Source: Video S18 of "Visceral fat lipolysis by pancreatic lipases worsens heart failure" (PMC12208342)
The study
The authors study what happens to fat tissue when pancreatic enzymes reach it, using patient samples, mice and cultured cells. In culture they add purified enzymes to fat cells and follow them by live confocal imaging.

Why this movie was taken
It is the combined-enzyme condition, in merged channels. The cells are 3T3-L1 adipocytes (mouse line, differentiated until lipid droplets formed). They are exposed to honeybee venom phospholipase A2 (HbPLA2, which acts on phospholipids) and "lipase": human pancreatic triglyceride lipase fused to mCherry (PNLIPmCherry) plus its cofactor colipase. Green is LipidTOX, marking neutral lipid in lipid droplets; red is PNLIPmCherry; magenta/purple is TO-PRO-3, a dye that enters cells whose membrane is permeable; grey is bright-field. Single panel, 20x objective, one image every 3 min; the printed clock runs from 00:00 to 06:00 (h:min). No scale bar is given, and the exact moment of each enzyme addition is not stated.

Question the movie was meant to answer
Do the lipid droplets, membrane integrity and lipase location change in adipocytes given both enzymes, and if so when and where?

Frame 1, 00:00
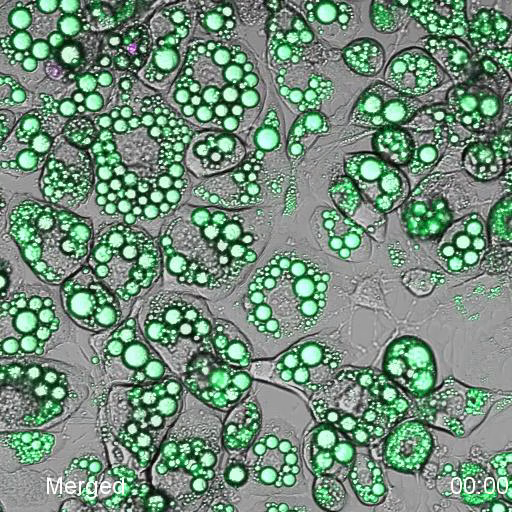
These 3T3-L1 adipocytes store triglyceride in droplets, each a neutral-lipid core under a phospholipid monolayer studded with proteins such as perilipin. Normally the cells' own lipases, ATGL and HSL, release fatty acids from these stores in a regulated way. Pancreatic lipase works instead in the gut lumen, where colipase anchors it to fat surfaces that phospholipids would otherwise shield. An intact plasma membrane should keep the added enzyme away from the droplets. The experiment asks whether HbPLA2, which cleaves phospholipids, opens that route: TO-PRO-3 will report membrane permeability, PNLIPmCherry where the lipase goes, and LipidTOX what happens to the stored fat.

At the start, the culture looks largely healthy and well loaded. LipidTOX fills round, sharply bounded droplets, from a few large ones per cell to many small ones, often ringing a droplet-free centre that probably holds the nucleus. Cell outlines are smooth and continuous, and thin, lipid-poor cells between the adipocytes are probably incompletely differentiated. TO-PRO-3 marks only two small sites in one corner of the field, likely cells or debris already damaged, so nearly all membranes still exclude the dye. No PNLIPmCherry accumulation is visible on cells or droplets, though this cannot tell us whether enzyme is already in the medium.

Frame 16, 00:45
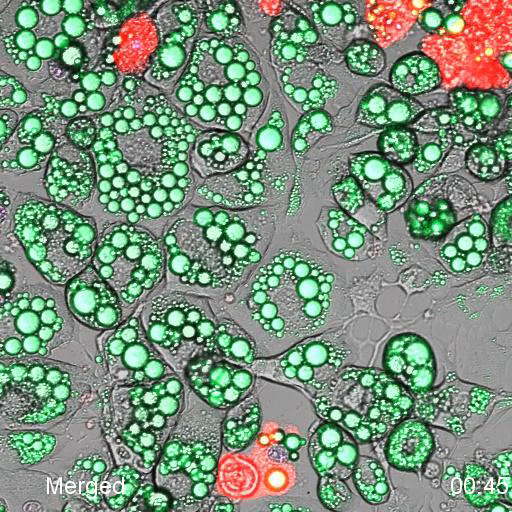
The lipase is breaking into the adipocytes one cell at a time, and most droplets it reaches lose their LipidTOX. PNLIPmCherry appears throughout the medium between 00:09 and 00:12, while neighbouring adipocytes stay clear, so intact membranes exclude it. By 00:24 it has filled a few cells, including one at an original TO-PRO-3 site, and it then spreads through a cluster of adipocytes in another corner.

One ring-shaped adipocyte shows the steps. From 00:30 it swells out a clear bleb and its ring of droplets merges into fewer ones; by 00:36 a faint TO-PRO-3-stained body, probably its nucleus, appears while lipase is still kept out; and between 00:42 and 00:45 lipase enters. Its membrane therefore leaks a small dye several minutes before it admits the enzyme. Lipase overlapping LipidTOX on the surviving droplets suggests binding to their surfaces. Probably HbPLA2 weakens the membrane, and perhaps the droplet monolayer, letting lipase and colipase hydrolyse triglyceride. The concentric lipase pattern in the cell next door may be layered fatty-acid products.

Most adipocytes keep sharp droplets, so cells differ widely in when they fail. The medium signal weakens slowly, then drops across the whole field in one interval at 00:42. Such a step points to a changed imaging or display setting rather than uptake by cells, and fainter lipase signal still fills the medium.

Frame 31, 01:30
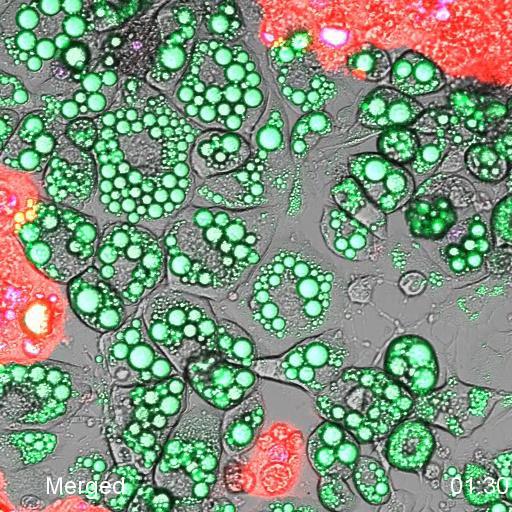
The attack has become a spreading front: lysing adipocytes now appear to expose their neighbours, and lipase-filled area doubles to about 10% of the field. The upper cluster grows inward, and a second zone enters from the opposite edge by about 01:00. A droplet-rich adipocyte there merges droplets around one large one by 01:15; PNLIPmCherry coats its droplets by 01:24, and by 01:30 most are gone and the largest is collapsing. Once lipase binds, hydrolysis takes minutes. Attacked droplets also take up TO-PRO-3 as they shrink, so the dye probably binds lipolysis products as well as nuclei. Released fatty acids and lysophospholipids probably weaken adjacent membranes, though local enzyme build-up could also explain the spread.

The adjoining adipocyte gains lipase only on droplets facing the front, so entry can begin on one side of a cell. Elsewhere, a cell with a newly TO-PRO-3-stained body keeps its droplets and shows no lipase, again suggesting that permeability to a small dye can come first.

The isolated lower adipocyte loses its remaining LipidTOX by 01:06. Its oval neighbour fuses small droplets into one large one between about 00:51 and 01:06, yet admits no lipase by 01:30: fusion can be an effect of a lysing neighbour and need not lead quickly to lysis. Another spent cell loses its lipase signal, leaving a granular remnant; enzyme may detach when substrate runs out. Distant adipocytes remain intact.

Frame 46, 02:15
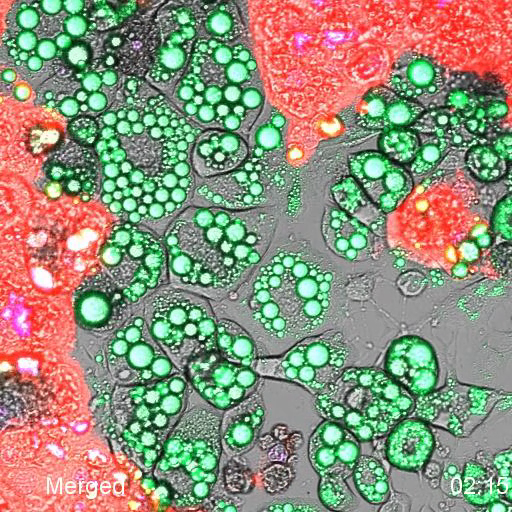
Adipocytes at both fronts now repeat a sequence: droplets fuse, the membrane leaks TO-PRO-3, then lipase enters. The adipocyte touching the opposite-edge front merges droplets into one large one between 01:30 and 01:42, shows a TO-PRO-3-stained body, probably its nucleus, by 01:51 while lipase is still outside, and is filled by 01:57. Several of its droplets then swell and deform, taking up TO-PRO-3 while still staining strongly with LipidTOX at 02:15. Other adipocytes beside the fronts also merge droplets without visible lipase. Loss of phosphatidylcholine is known to promote such coalescence [PMC10866454], so HbPLA2 could be thinning the monolayer, or fatty acids from lysed neighbours could be destabilising it.

A ring-shaped adipocyte under the upper front shows a TO-PRO-3 body at 01:36, gains lipase by 01:42 and has almost no LipidTOX by 02:00, followed by its smaller neighbour. A separate focus ignites away from both fronts, beside the cell that became TO-PRO-3-permeable at 01:30. At 01:54 lipase touches the edge of a droplet-packed cell facing that stained body, coats its droplets by 02:00, and little LipidTOX remains by 02:15, when the droplets of the permeable cell itself are being coated. Local membrane failure can therefore seed new spread, with a delay of some 24 minutes.

The isolated spent cell loses most of its lipase, but the large lysed zones keep theirs, so substrate exhaustion alone does not explain release.

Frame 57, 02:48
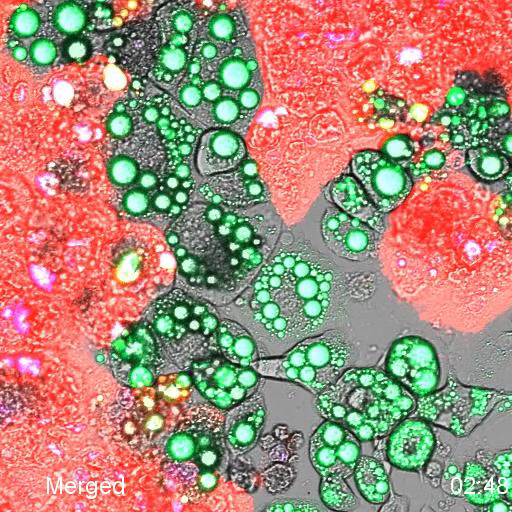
Adipocytes at the front keep to the same order of failure: droplets fuse, the cell becomes permeable, then lipase enters. The C-shaped adipocyte beside the opposite-edge front merges droplets by 02:27, shows a faintly TO-PRO-3-stained body, probably its nucleus, by 02:30–02:36, and is largely overrun by lipase by 02:48. The large droplet below it gains lipase at its edge by 02:24–02:27, deforms by 02:30 and by 02:36 is drawn out, leaving a misshapen body that keeps LipidTOX and takes up TO-PRO-3. Attack therefore does not always empty a droplet within minutes.

The droplet-packed ring cell above fuses dozens of droplets into a few large ones, beginning on the side facing the front, with no visible lipase inside. Distant adipocytes keep separate droplets, so HbPLA2 acting uniformly cannot explain the fusion. Fatty acids and lysophospholipids spreading from lysed neighbours probably contribute, perhaps by helping HbPLA2 reach the monolayer.

The separate focus expands into a smooth-edged disc across thin, lipid-poor areas, and the upper front sends a tongue between cells. Lipase may therefore travel with a spreading film of lipid products, not only from adipocyte to adipocyte.

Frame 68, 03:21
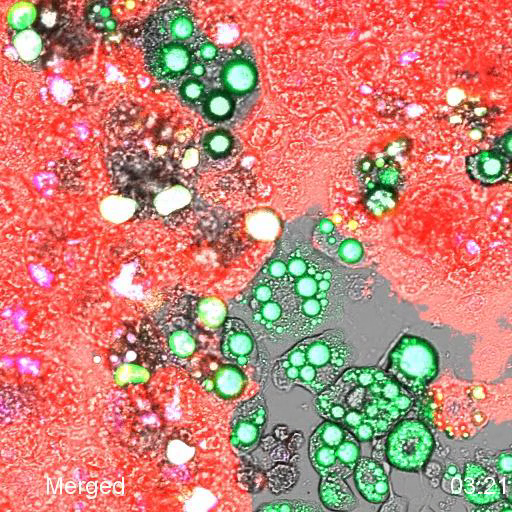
The two fronts have joined, and the adipocytes bridging them are almost entirely overrun. One bridging cell fuses many droplets into a single large one by 03:09, before PNLIPmCherry coats it by 03:15. That droplet then fills with TO-PRO-3 by 03:18, while its LipidTOX brightens instead of falling. Its single-droplet neighbour shows a faint TO-PRO-3 body around 03:06, before lipase closes in, repeating the earlier order. Ahead of the front, another adipocyte merges its droplets into one without visible lipase, and the largest adipocyte fuses its two big droplets and many small ones from about 03:00 to 03:12.

Several attacked droplets become lumpy or capsule-shaped and carry all three fluorescent signals. Probably fatty acids and bound enzyme stiffen their surfaces; TO-PRO-3, a cation, may bind acidic products there, so its signal on droplets need not report membrane permeability. Their strong LipidTOX suggests that much neutral lipid remains, though the dye may also enter altered droplets more easily.

The upper adipocyte keeps its interior largely free of lipase though nearly surrounded, so contact alone does not guarantee immediate entry. Separate lipase patches appear ahead of the former disc by 02:54 and later join it, so spread is not purely continuous: enzyme from the medium may bind newly damaged thin cells.

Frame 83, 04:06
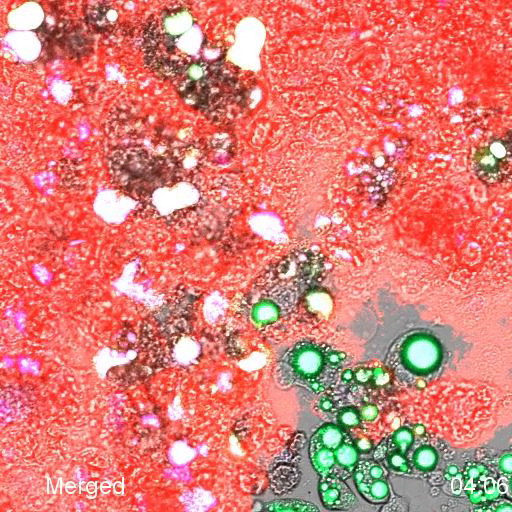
The remaining adipocytes repeat the same order: droplets fuse, permeability rises, then lipase enters. The adipocyte at the tip of the intact patch merges its ring of droplets from about 03:24, and shows a faint TO-PRO-3-stained body, probably its nucleus, by 03:51 as lipase pushes in from its edges. At 04:06 it has lost its smaller droplets but still keeps two large LipidTOX-filled ones, one of them deforming and taking up TO-PRO-3. Its droplet-rich neighbour fuses from 03:42, shows a faint TO-PRO-3 body by 03:48–03:54, and lipase enters by 04:00 from the side facing a just-consumed cell. The densely packed ring cell beside that same cell collapses into a few droplets between 03:42 and 04:06, still largely lipase-free. This fits membrane-active products, with HbPLA2, acting ahead of the enzyme.

The nearly surrounded upper adipocyte finally yields droplet by droplet from its lower end, so its resistance was only a delay. Its largest droplet, like several others, becomes a misshapen body filled with TO-PRO-3. LipidTOX turns grainy and falls in some of these bodies but hardly changes in others, so they are probably mixtures of products and undigested fat. The largest single-droplet cell and a three-droplet cell still hold.

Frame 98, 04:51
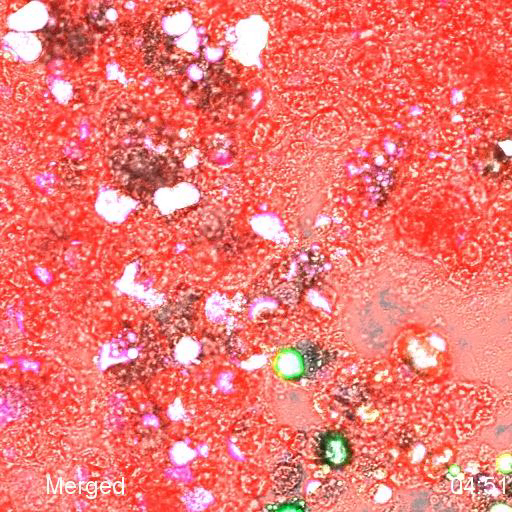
The last strongholds are falling, and large droplets offer no lasting protection. The largest single-droplet adipocyte, which had fused its droplets about an hour earlier, still looks nearly intact at 04:12. A faint TO-PRO-3-stained body, probably its nucleus, appears by 04:15; the droplet loses its round outline by 04:21, and by 04:27 PNLIPmCherry surrounds it. The droplet then fills with TO-PRO-3 by 04:30 and shrinks, leaving a lumpy residue by 04:51 whose LipidTOX is clearly weaker. This cell therefore follows the usual order of fusion, permeability and lipase entry, with an unusually long wait after fusion.

The three-droplet cell goes through the same order faster: its droplets merge by 04:15, a faint TO-PRO-3 body appears by 04:21, lipase reaches one side and the droplet indents there by 04:36, and it has shrunk by 04:51. In the adipocyte at the former tip of the patch, the last round droplet becomes a crescent by 04:12, probably eroded from one side, and its LipidTOX then fades while TO-PRO-3 stays.

Lipase covers the thin, lipid-poor gaps only gradually and patchily, consistent with a spreading product film. A few LipidTOX-rich droplets remain, one now rimmed by lipase.

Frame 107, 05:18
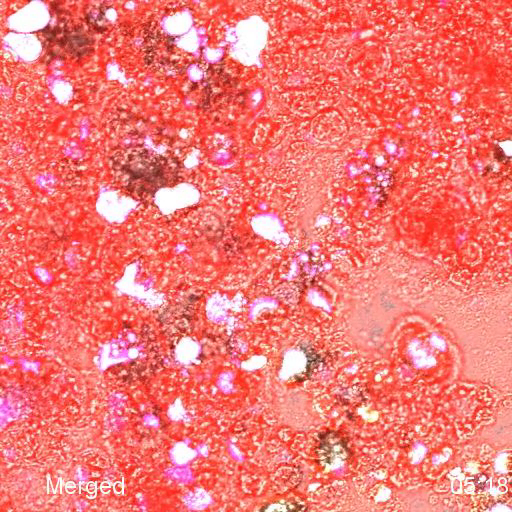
The attack is nearly complete: lipase is converting the last LipidTOX-rich droplets while most of the field has stopped changing. The droplet that PNLIPmCherry only rimmed at 04:51 fills with TO-PRO-3 between 04:57 and 05:06, and its LipidTOX-rich core shrinks by roughly a quarter by 05:18 as it becomes a lumpy body. Below it, the fused droplet of the former three-droplet adipocyte loses more than half of its LipidTOX by 05:06 and turns granular, and the droplet at the field's lower margin follows. Neutral lipid is probably giving way to fatty-acid-rich material in these bodies.

Beside the thin, lipid-poor area, the residue of the largest adipocyte loses more LipidTOX and separates into lobes, while smooth, lipase-containing layers expand around it. These may be swollen lamellar products, supporting the product-film idea, though a membrane bleb could look similar. The remaining lipase-free patches shrink slowly.

Older remnants behave according to size. Most large lumps keep nearly all their LipidTOX, so they may still hold neutral lipid that lipase no longer reaches, perhaps behind accumulated fatty acids. Small remnants in the upper lysed zone keep fading, which suggests slow digestion or dispersal where the surface is large for the volume.

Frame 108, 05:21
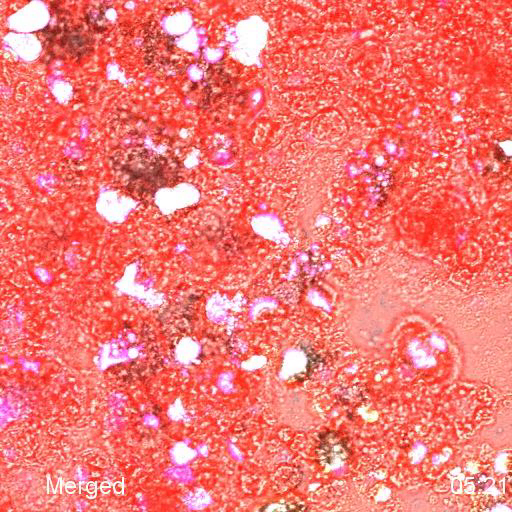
Digestion has slowed so far that three minutes show almost no change: no further adipocyte is visibly invaded, and the late-attacked body loses only a few per cent of its LipidTOX. The crescent-shaped and lumpy droplet remnants keep their outlines and their overlapping LipidTOX, PNLIPmCherry and TO-PRO-3 signals. The lobed residue with its surrounding layers also holds its form, and the lipase-poor patches keep nearly the same borders.

Earlier, attacked droplets deformed within a few frames, so this slowness fits accessible triglyceride being largely spent. The larger remnants nevertheless still stain brightly with LipidTOX. They may retain neutral lipid shielded by fatty-acid-rich material that is slow to disperse, or the dye may persist in partly digested lipid. Three minutes is too short to exclude continuing slow hydrolysis. Lipase staying on these remnants therefore shows retention, not necessarily ongoing catalysis.

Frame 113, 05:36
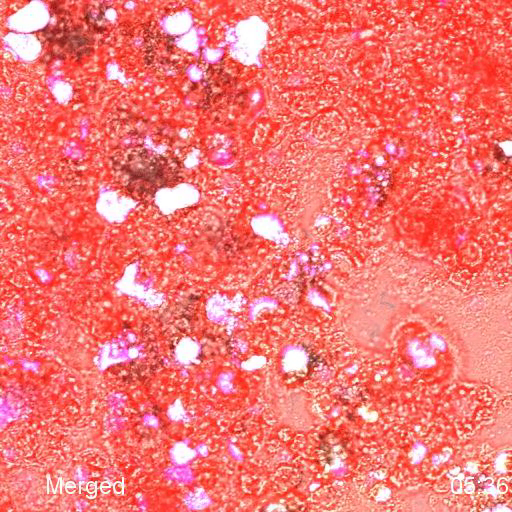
Slow digestion continues in a few late-attacked bodies. The late-attacked droplet rounds up and its LipidTOX-rich core shrinks by nearly a quarter between 05:21 and 05:36. TO-PRO-3 already pervades the whole body and is strongest in its core, so the TO-PRO-3-rich rim that appears by about 05:30 marks where LipidTOX has retreated. This fits a product shell growing inward around remaining neutral lipid, and dye bound to acidic lipid products rather than a newly permeable cell. The granular droplet near the field's lower margin, which had already lost most LipidTOX, sheds much of its dark material and becomes a looser, lipase-tinted remnant, while the one at the margin itself largely fades.

The lobed residue draws its pieces closer together, and the lipase-containing layers around it tighten and lose part of their outer contour. The layers are therefore a changing structure, perhaps product lamellae rearranging or dispersing, although a collapsing bleb remains possible.

PNLIPmCherry also creeps further into the lipase-poor patches. Older crescent and lumpy remnants hardly change, consistent with little triglyceride still accessible there, but small remnants in the upper lysed zone lose about a quarter of their LipidTOX-stained area over the same 15 minutes.

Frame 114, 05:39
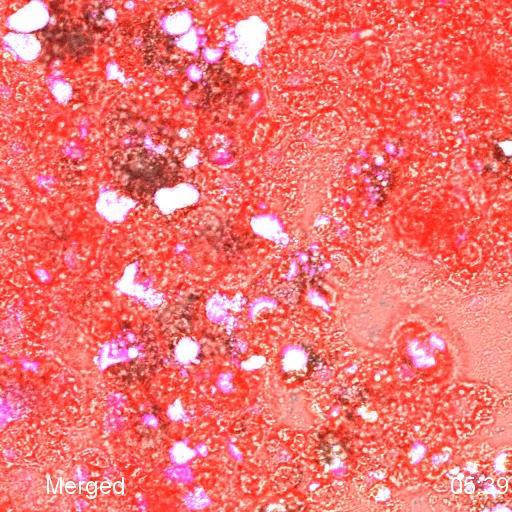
The lysed culture barely changes over these three minutes, so whatever digestion remains is now too slow to resolve between neighbouring frames. The paired and lumpy droplet remnants beside the dark, granular cell debris keep their outlines and overlapping signals. LipidTOX and TO-PRO-3 dim slightly in almost every remnant at once, more like a small focus change than a burst of hydrolysis. The late-attacked body keeps its TO-PRO-3-rich rim, and the lobed residue holds its pieces and surrounding layers. PNLIPmCherry makes no clear advance into the lipase-poor patches.

This fits a slow tail in which lipase stays bound to partly digested material, probably rich in fatty acids, with little triglyceride still accessible. In pancreatic fat necrosis, released fatty acids also form poorly soluble calcium soaps. The granular debris could include such deposits, but bright-field cannot separate them from collapsed cytoplasm and membranes.

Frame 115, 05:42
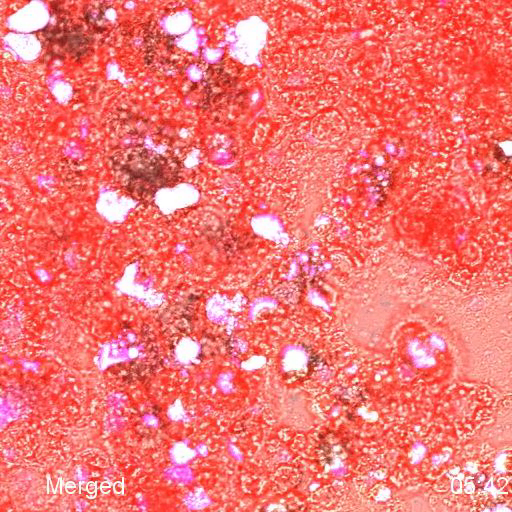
The lysed culture again shows no resolvable change over these three minutes. The lumpy remnants flanking the dark granular debris keep their outlines and overlapping LipidTOX, PNLIPmCherry and TO-PRO-3 signals. The late-attacked body keeps its TO-PRO-3-rich rim, the lobed residue keeps its surrounding layers, and the lipase-poor patches keep their borders.

The remnants also hold their irregular shapes and positions. A liquid triglyceride droplet freed of restraint should round up under surface tension, as the droplets did when they fused earlier. Persistent lumps and crescents therefore suggest stiff or semi-solid material, probably fatty-acid-rich, or droplets held by collapsed cell debris; the movie cannot separate these.

With no clearly intact, fat-loaded adipocyte left in view, the spread has probably run out of fresh substrate. Any remaining hydrolysis is too slow to see at this interval, or hidden by saturated signal.

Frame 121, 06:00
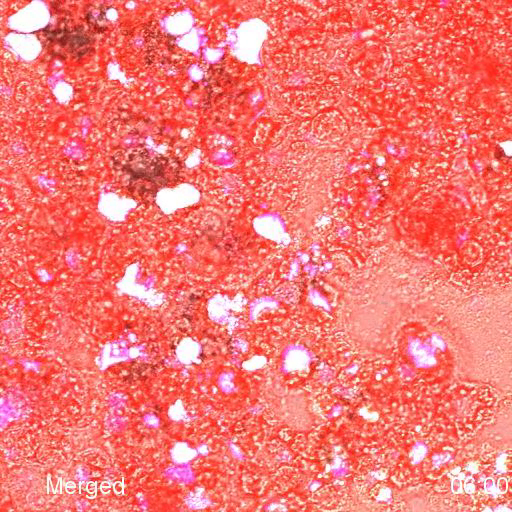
Only slow breakdown continues in the lysed culture, most clearly in the smallest remnants. In the upper lysed zone, small bodies that still carried LipidTOX and TO-PRO-3 lose more of both by 06:00, some almost completely. These small bodies have a high surface-to-volume ratio, which favours a surface-acting lipase, although they could also disperse or drift away.

Dark clusters beside the TO-PRO-3-rimmed body and near the lower margin thin out and take on PNLIPmCherry, continuing earlier losses. Part of their fading, and most of the lightening of the largest dark mass, comes in one step at 05:51, when the focus probably shifts and LipidTOX brightens in most remnants; it therefore cannot all be read as digestion, nor does it rule calcium soaps in or out.

The lobed residue and the large lumps and crescents keep their shapes. Many still stain brightly with LipidTOX, so fat digestion is probably incomplete, with neutral lipid trapped in product-rich bodies.

Over six hours, the adipocytes lost membrane integrity, admitted lipase and lost most of their distinct LipidTOX-filled droplets in a spreading wave. Without single-enzyme controls, this movie cannot assign each step to HbPLA2 or lipase.

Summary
Adipocytes store triglyceride in droplets under a phospholipid monolayer, behind a plasma membrane that should keep extracellular lipase out. At 00:00 nearly all cells exclude TO-PRO-3 and hold sharply bounded LipidTOX droplets. PNLIPmCherry enters the medium at 00:12 and has filled a few cells by 00:24. From about 01:00 lysis spreads inward from two edges, with a separate focus igniting at 01:54 beside an already permeable cell; lipase covers about 10% of the field at 01:30, 40% at 02:48, 74% at 04:06 and 87% at 04:51. Many adipocytes near these zones first fuse their droplets. Several then show a faint TO-PRO-3-stained body, probably the nucleus, minutes before lipase enters. Small droplets lose LipidTOX within minutes to tens of minutes; many large ones instead become misshapen bodies that fill with TO-PRO-3 and still stain with LipidTOX at 06:00. The two fronts join by 03:21, the largest adipocyte is breached by about 04:21, and little recognisable adipocyte structure remains by 05:36. Probably HbPLA2 weakens membranes and droplet monolayers, lipase with colipase hydrolyses the exposed triglyceride, and the released fatty acids and lysophospholipids help damage neighbouring cells.

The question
Largely answered for when and where. All three features change. Droplets fuse, shrink or deform, most clearly between 01:30 and 04:51. TO-PRO-3 stains probable nuclei around 00:36, 01:30–01:51, 02:30–02:36, 03:06, 03:51 and 04:15–04:21, usually before visible lipase entry in the cells that could be followed. Lipase moves from the medium (00:12) into single cells (by 00:24), onto droplet surfaces (01:24–02:00) and across nearly the whole field (04:51–06:00). The 00:00, 02:15 and 04:51 frames show the spatial progression best.

Less certain are late triglyceride content and permeability. TO-PRO-3 also fills attacked droplets, so its total signal overstates permeable cells, and LipidTOX may stain partly digested lipid. The sudden drop in medium signal at 00:42 and part of the late fading after 05:51 are probably imaging changes. Without single-enzyme controls, or a known time for HbPLA2 addition, the movie cannot assign steps to HbPLA2 or lipase, or give true delays.

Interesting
1. Droplet fusion precedes visible lipase, often in cells near the front, including the largest adipocyte, which fused about an hour before it failed. Diffusing fatty acids or lysophospholipids may strip or destabilise the monolayer; loss of phosphatidylcholine promotes coalescence in other cells [PMC10866454]. I am confident of the order in several cells, but not of the cause; one fused cell stayed lipase-free for more than two hours. Test: HbPLA2 alone, catalytically dead lipase, or excess fatty-acid-free albumin, with perilipin imaging.

2. Lysis spreads locally and lipase also covers thin, lipid-poor areas, suggesting a self-propagating wave carried by a product film. Spread is clear; the film is a guess, since enzyme could bind damaged thin cells directly. Test: flow across the culture, gaps between adipocytes, albumin, and a fluorescent fatty-acid sensor.

3. Large lumpy residues keep their shapes, lipase, TO-PRO-3 and most of their LipidTOX for over an hour, while small remnants fade. They may be neutral lipid trapped in semi-solid, fatty-acid-rich material, or droplets held by debris. Their persistence is clear; their composition is unknown. Test: Raman imaging or lipidomics, photobleaching recovery of lipase, calcium chelation, and a second permeability dye.

